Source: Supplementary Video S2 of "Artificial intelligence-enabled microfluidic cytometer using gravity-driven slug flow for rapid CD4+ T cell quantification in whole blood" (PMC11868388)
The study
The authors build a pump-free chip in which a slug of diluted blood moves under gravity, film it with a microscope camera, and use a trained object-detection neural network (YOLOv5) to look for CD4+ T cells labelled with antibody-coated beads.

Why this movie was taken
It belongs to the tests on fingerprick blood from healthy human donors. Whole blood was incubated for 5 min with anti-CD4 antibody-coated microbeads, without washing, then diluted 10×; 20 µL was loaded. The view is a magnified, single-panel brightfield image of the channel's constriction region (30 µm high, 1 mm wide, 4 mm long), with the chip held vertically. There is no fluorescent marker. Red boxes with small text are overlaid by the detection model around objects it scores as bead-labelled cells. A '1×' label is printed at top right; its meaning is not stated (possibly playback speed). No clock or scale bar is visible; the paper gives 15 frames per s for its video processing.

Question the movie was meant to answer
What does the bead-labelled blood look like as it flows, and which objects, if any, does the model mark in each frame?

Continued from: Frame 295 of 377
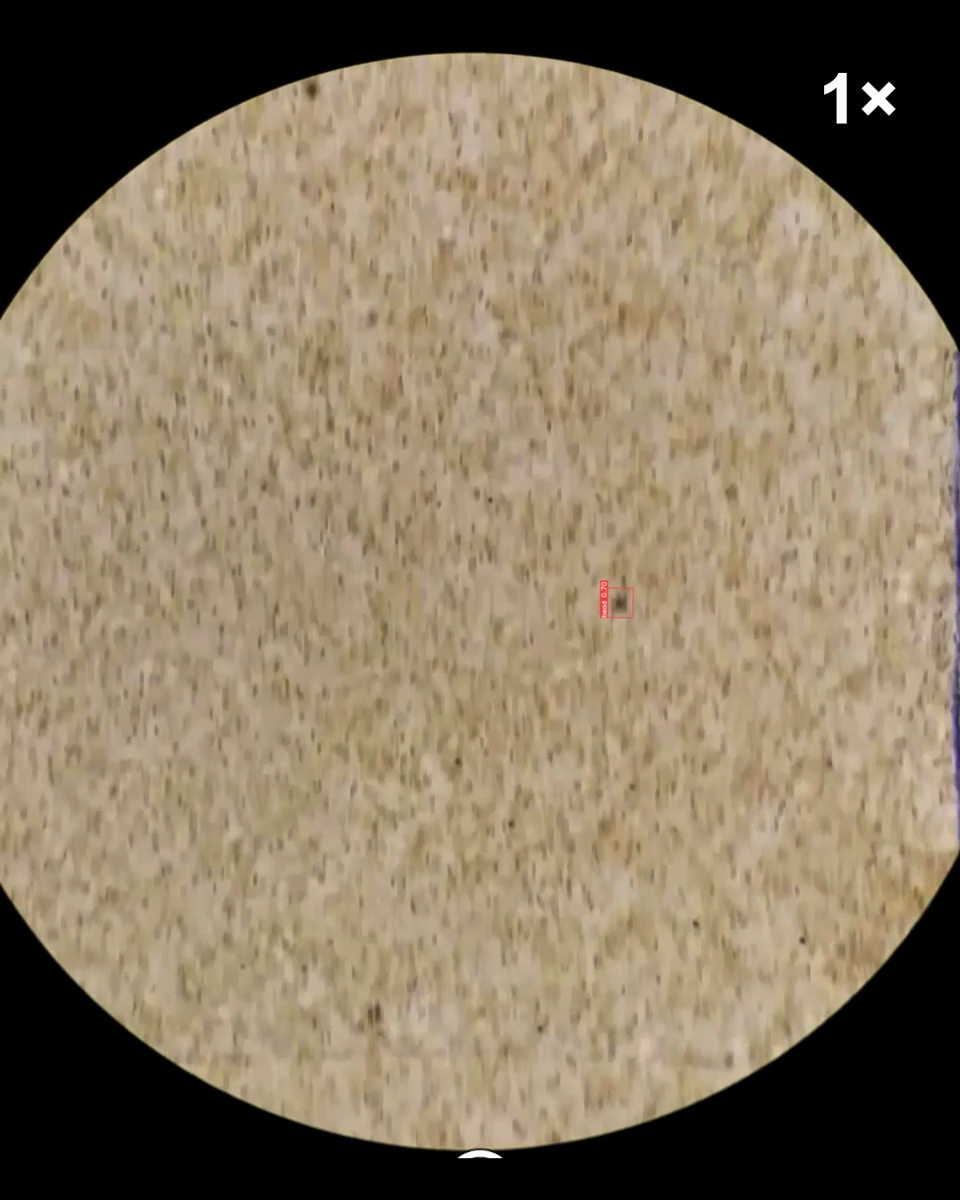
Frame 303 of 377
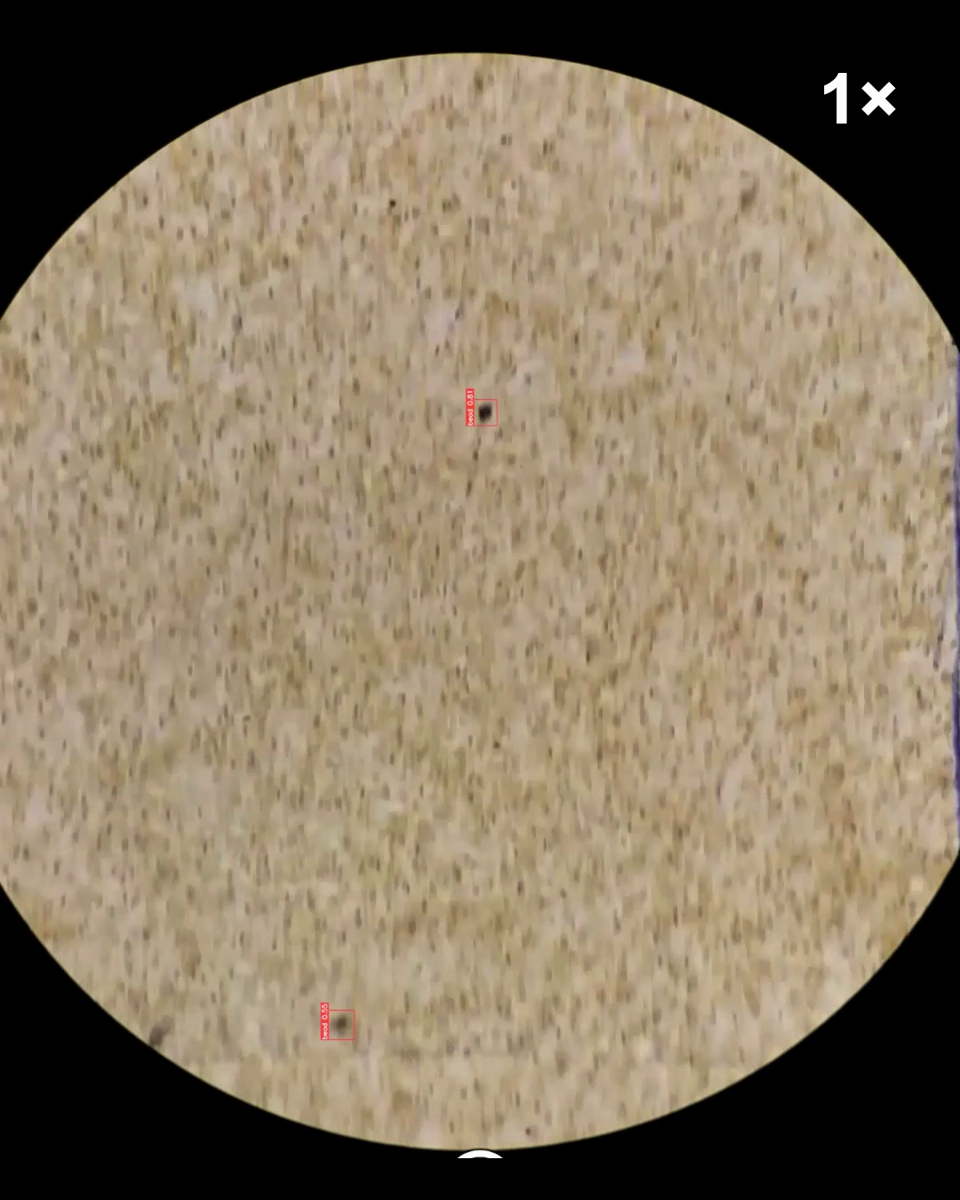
The flow delivers three candidate CD4+ cells in separate lanes. The body that had just entered is now boxed, loses its box once at mid-field, then regains it and nears the downstream edge (0.55). A faster one, farthest from the visible wall, is boxed twice, at first with 0.80, and is now an unboxed smudge at the downstream edge. Some smudged bodies noted earlier may therefore be missed candidates. The third, dark and compact, scores 0.81 twice. All could still be bead clumps or monocytes. The two earlier candidates have left.

The smudged candidate travels about 1.6 times as fast as the other two, and nearly five times as fast as a sharp, probably free bead upstream. If it rides near mid-depth, the other two lie perhaps 5 to 6 µm from a broad face; their depths are inferred from speed alone. Faster motion and defocus could both explain its smeared outline. Red-cell crowding is unchanged.

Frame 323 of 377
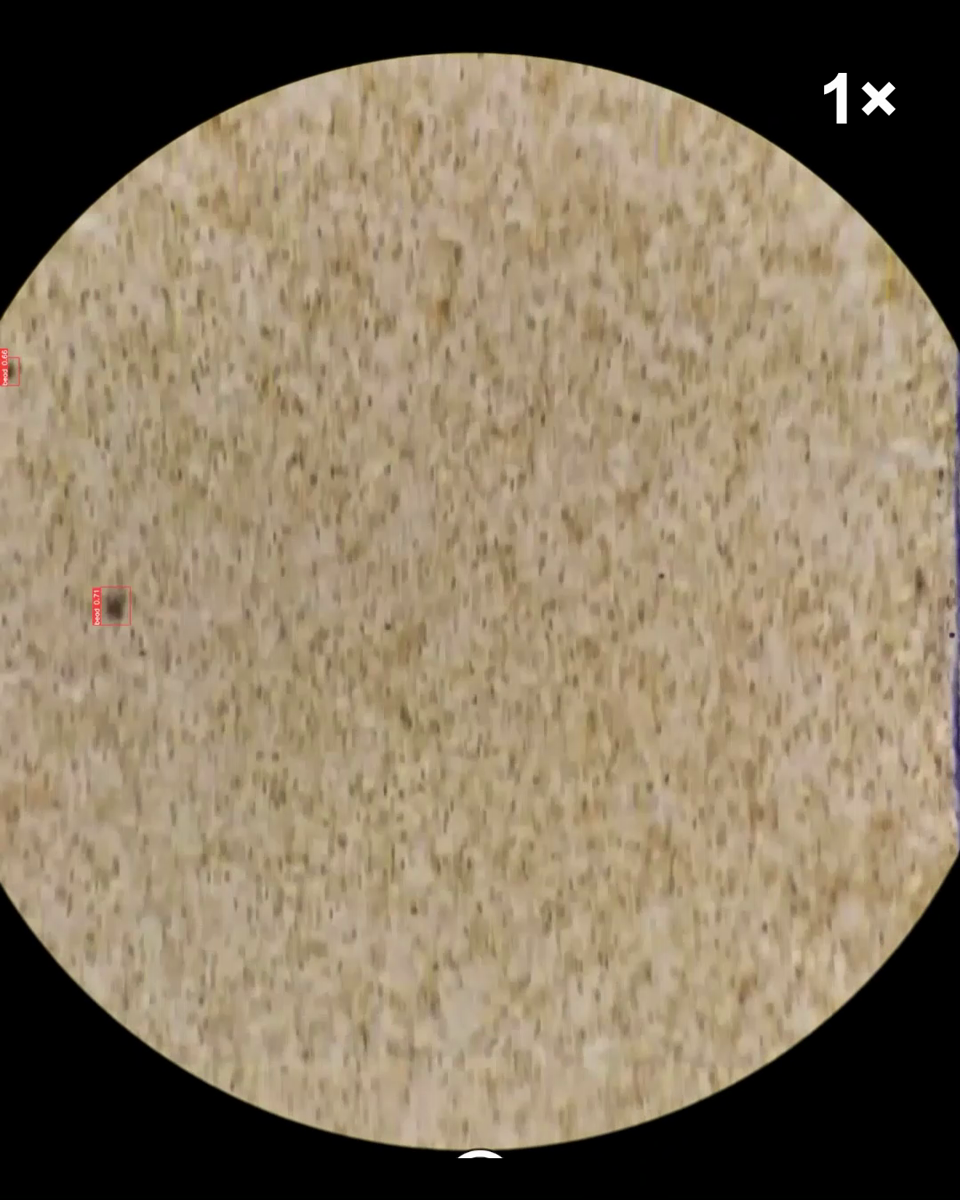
The flow clears the earlier candidate CD4+ cells, brings two more nearer the visible wall and then three on the opposite side. The dark, compact candidate keeps its box in three further images (0.77 to 0.81) until it reaches the downstream edge. The two nearer the wall are each boxed only once, upstream or at mid-field (0.72 and 0.70), and then run on as dark, unboxed bodies, so the lull in boxes that follows is partly a lull in detection rather than in bulky bodies. On the far side a small one is boxed once at the edge of view before the current pair (0.71 and 0.66) arrive in separate lanes. The darker of the pair is smudged, and bead clumps or monocytes remain possible for all.

One probably free bead creeps along the visible wall without sticking, while another farther into the channel moves about 2.5 times as fast. Drag from the side wall, as well as depth, could explain this. Both appear to pause together once, but there the recording holds one image for twice the usual time; from one new image to the next each advances evenly, so neither adhesion nor a flow fluctuation is needed. Red-cell crowding is unchanged.

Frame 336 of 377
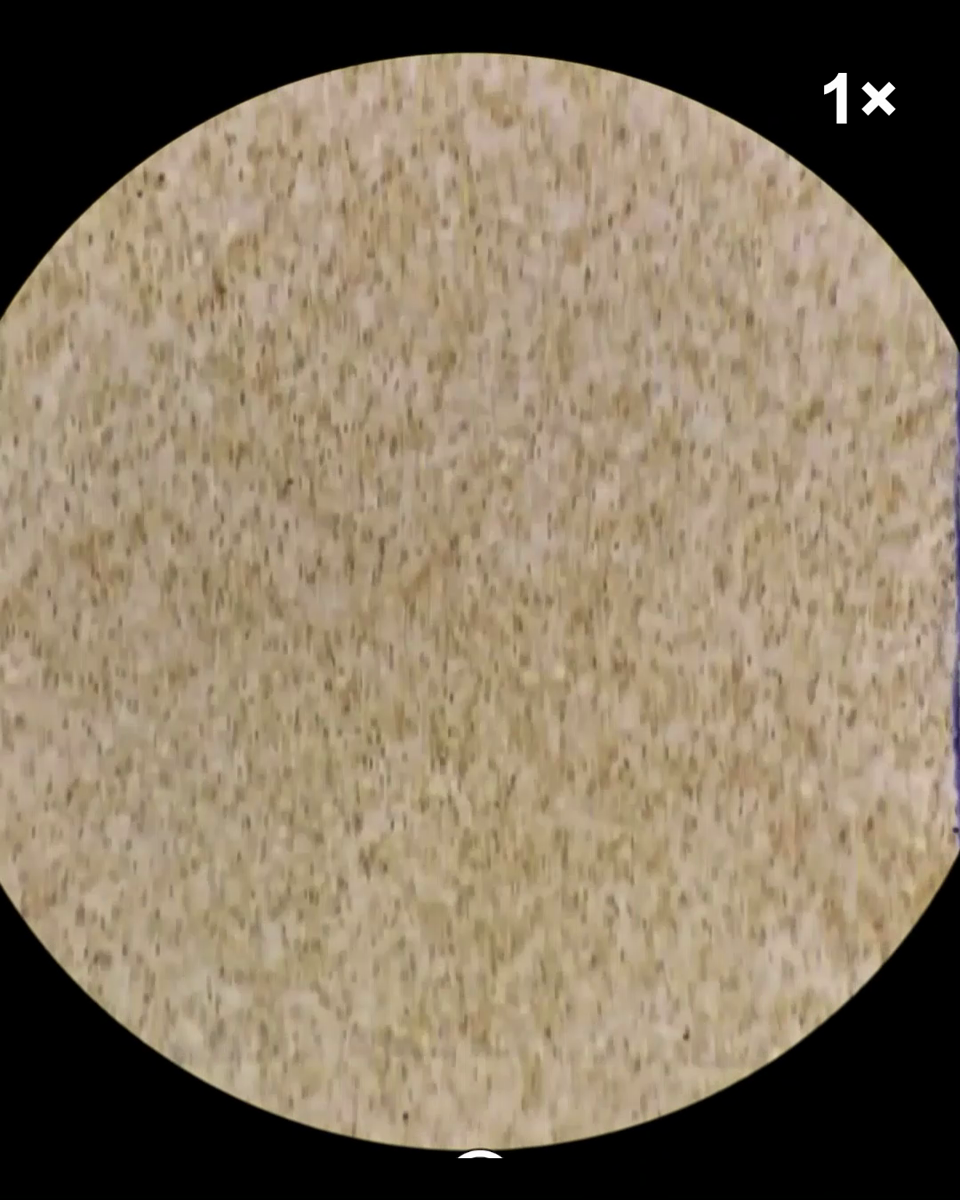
The flow carries both candidate CD4+ cells out of view and then brings none the model marks, another gap compatible with random arrival. The darker, smudged candidate crosses nearly a third of the field before leaving. The other is boxed three times, keeping its lane and a nearly even pace. The first runs about 1.5 times as fast as the second, and the two outrun the probably free bead in mid-channel about fivefold and threefold. Different depths again explain this best, though bead clumps or monocytes remain possible for both.

The bead along the visible wall advances nearly a fifth of the field, less than half as far as the mid-channel bead appears to travel. It has now crept on through two intervals, which argues further against adhesion. Another compact speck enters upstream and later looks like a doublet, perhaps two beads or a bead beside a red cell; it stays unboxed. Red-cell crowding is unchanged, so the lull reflects a lack of marked targets rather than a stopped supply.

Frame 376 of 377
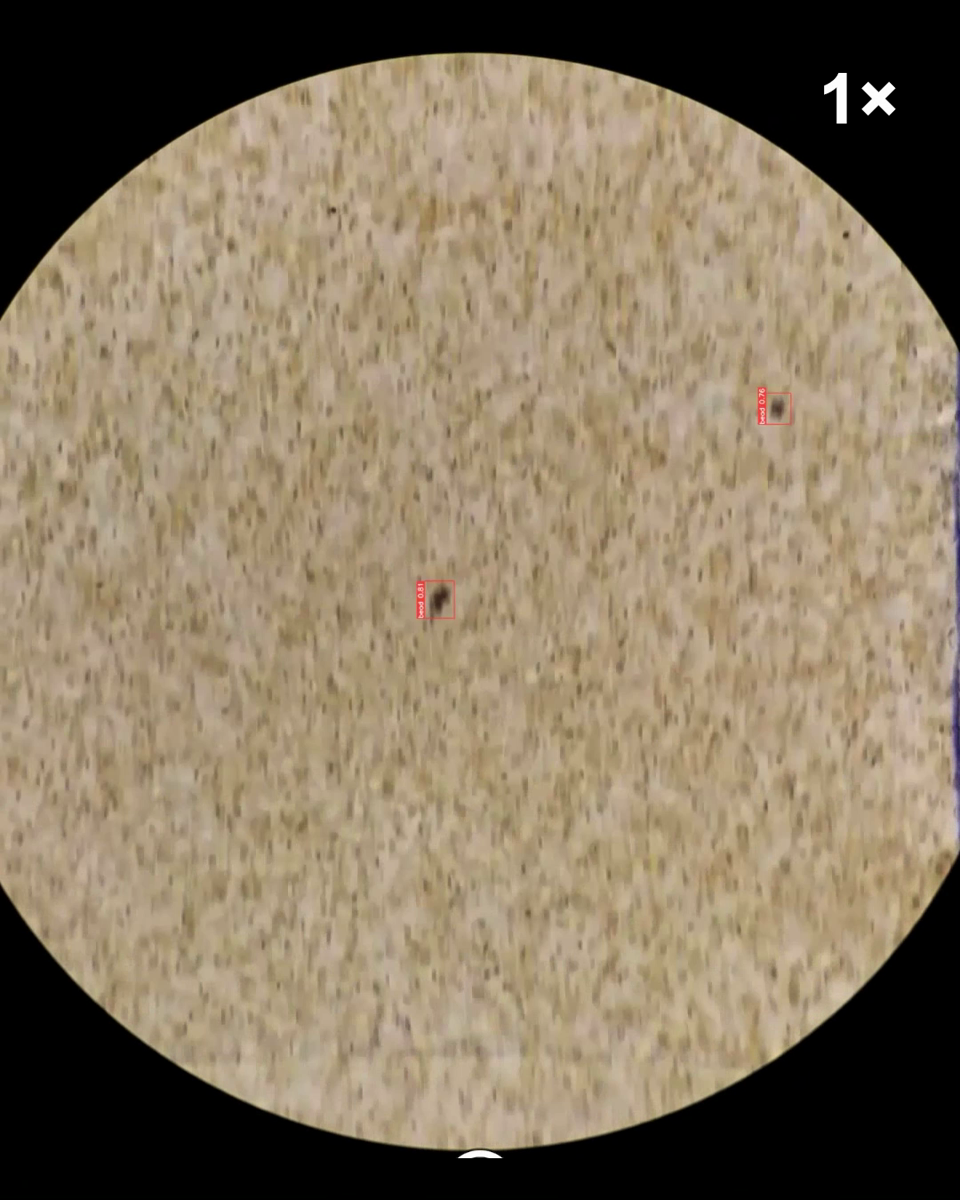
The flow ends the lull by carrying four candidate CD4+ cells through separate lanes. The first, dark and compact, is boxed in five successive new images from upstream to the downstream edge (0.79 to 0.81). The second is followed through three, its score falling from 0.75 to 0.54 before it runs on unboxed, so the model's confidence can fade on one body as it travels. The current pair is a dark, lobed body at mid-field (0.81), already boxed one image earlier, and a smudged one nearer the visible wall (0.76). Bead clumps or monocytes remain possible for all of them.

Three compact, probably free beads cross in neighbouring lanes, two abreast and one gradually falling behind, so they probably share nearly the same depth. Against the pair abreast, the first two candidates run between three and four times as fast and the lobed one about 4.5 times. That again places the candidates in faster fluid nearer mid-depth.

The bead along the wall is gone, consistent with creeping rather than adhesion. Red cells remain crowded and streaked, so blood is still being delivered as the recording closes.

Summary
Gravity drives tenfold-diluted blood through a shallow channel, where the flow carries rare bead-bearing bodies past a dense background of red cells. Anti-CD4 beads should make helper T cells bulkier and darker than the red cells around them. Most images are held for two frames, so the 377 frames contain only 185 different images. If those were taken at 15 per s, the film lasts about 12 s; the '1×' label probably marks playback speed, since the study's film of the whole chip carries '10×'.

At the start the suspension already fills the view and nothing is boxed. From about 0.6 s (frame 16), candidates arrive singly, in pairs and in short runs: three together near frame 65, two lobed bodies at 3.6 s (110), several at 9.5–10 s (291–303) and two at the end (376). The longest gaps, at frames 119–142 and 329–349, last under a second, which suits random arrival of rare cells. Candidates mostly keep their lanes and outrun the compact, probably free beads, usually two- to sixfold, as expected at different depths in laminar flow. Tracked beads advance evenly from one new image to the next, so apparent pauses come from held images. There is no jam or lasting slowdown.

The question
The flowing blood is a crowd of streaked red cells with small dark specks, probably free beads, and occasional larger dark bodies. The model mostly boxes the larger bodies, up to three at once, scoring about 0.51 to 0.84; linked from image to image, the boxes make up about 50 bodies. Frame 1 has no box. Most compact specks stay unmarked, but two are boxed once each (frames 44 and 265, 0.54 and 0.52). Boxes against the wall (frames 44, 115 and 228, 0.53 to 0.58) enclose no clear body and are probably false. Some bulky bodies go unboxed, and boxes lapse on tracked ones (two dark bodies are unmarked in frame 295). The movie shows clearly what the blood looks like and what is marked. It answers only partly whether the marked objects are CD4+ T cells: there is no independent label, and the overlay reads only "bead". On average about one marked body is in view, which is roughly what normal CD4+ counts would give, but monocytes also carry CD4 and are a known source of false counts (PMC8616869).

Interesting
1. Beads and candidates hardly overlap in speed: tracked beads advance about 3 to 11% of the field per new image, tracked candidates about 16 to 33%. If the fastest candidate rides at mid-depth, parabolic flow would put the slowest candidates about 4 µm from a broad face and most beads only 1 to 3 µm. A body several micrometres wide cannot centre as close to a face as a bead can, which fits. Red-cell collisions also push small particles toward walls, but that was shown at 20–40% red cells and is stronger at higher fractions (PMC8539585), so it is probably weak here. The speed difference is well supported; its cause is uncertain, and focus may hide fast, blurred beads at mid-depth. Depth-resolved tracking, with and without red cells, would test this.

2. Lobed candidates stay together while their lobes rearrange (around frame 110). This suggests several beads firmly held on one tumbling cell, but a bead clump would look alike. Confidence is moderate for cohesion, low for identity. Fluorescent CD3, CD14 and nuclear staining would separate T cells, monocytes and clumps; isotype-control beads would test specificity.

3. Candidates differ in darkness and bulk (compare frames 110 and 376). Bead load might follow CD4 density, but focus, motion blur and chance binding in 5 min could explain it; confidence is low. Stationary, in-focus bead counts against quantitative CD4 staining, over several incubation times, would test it.

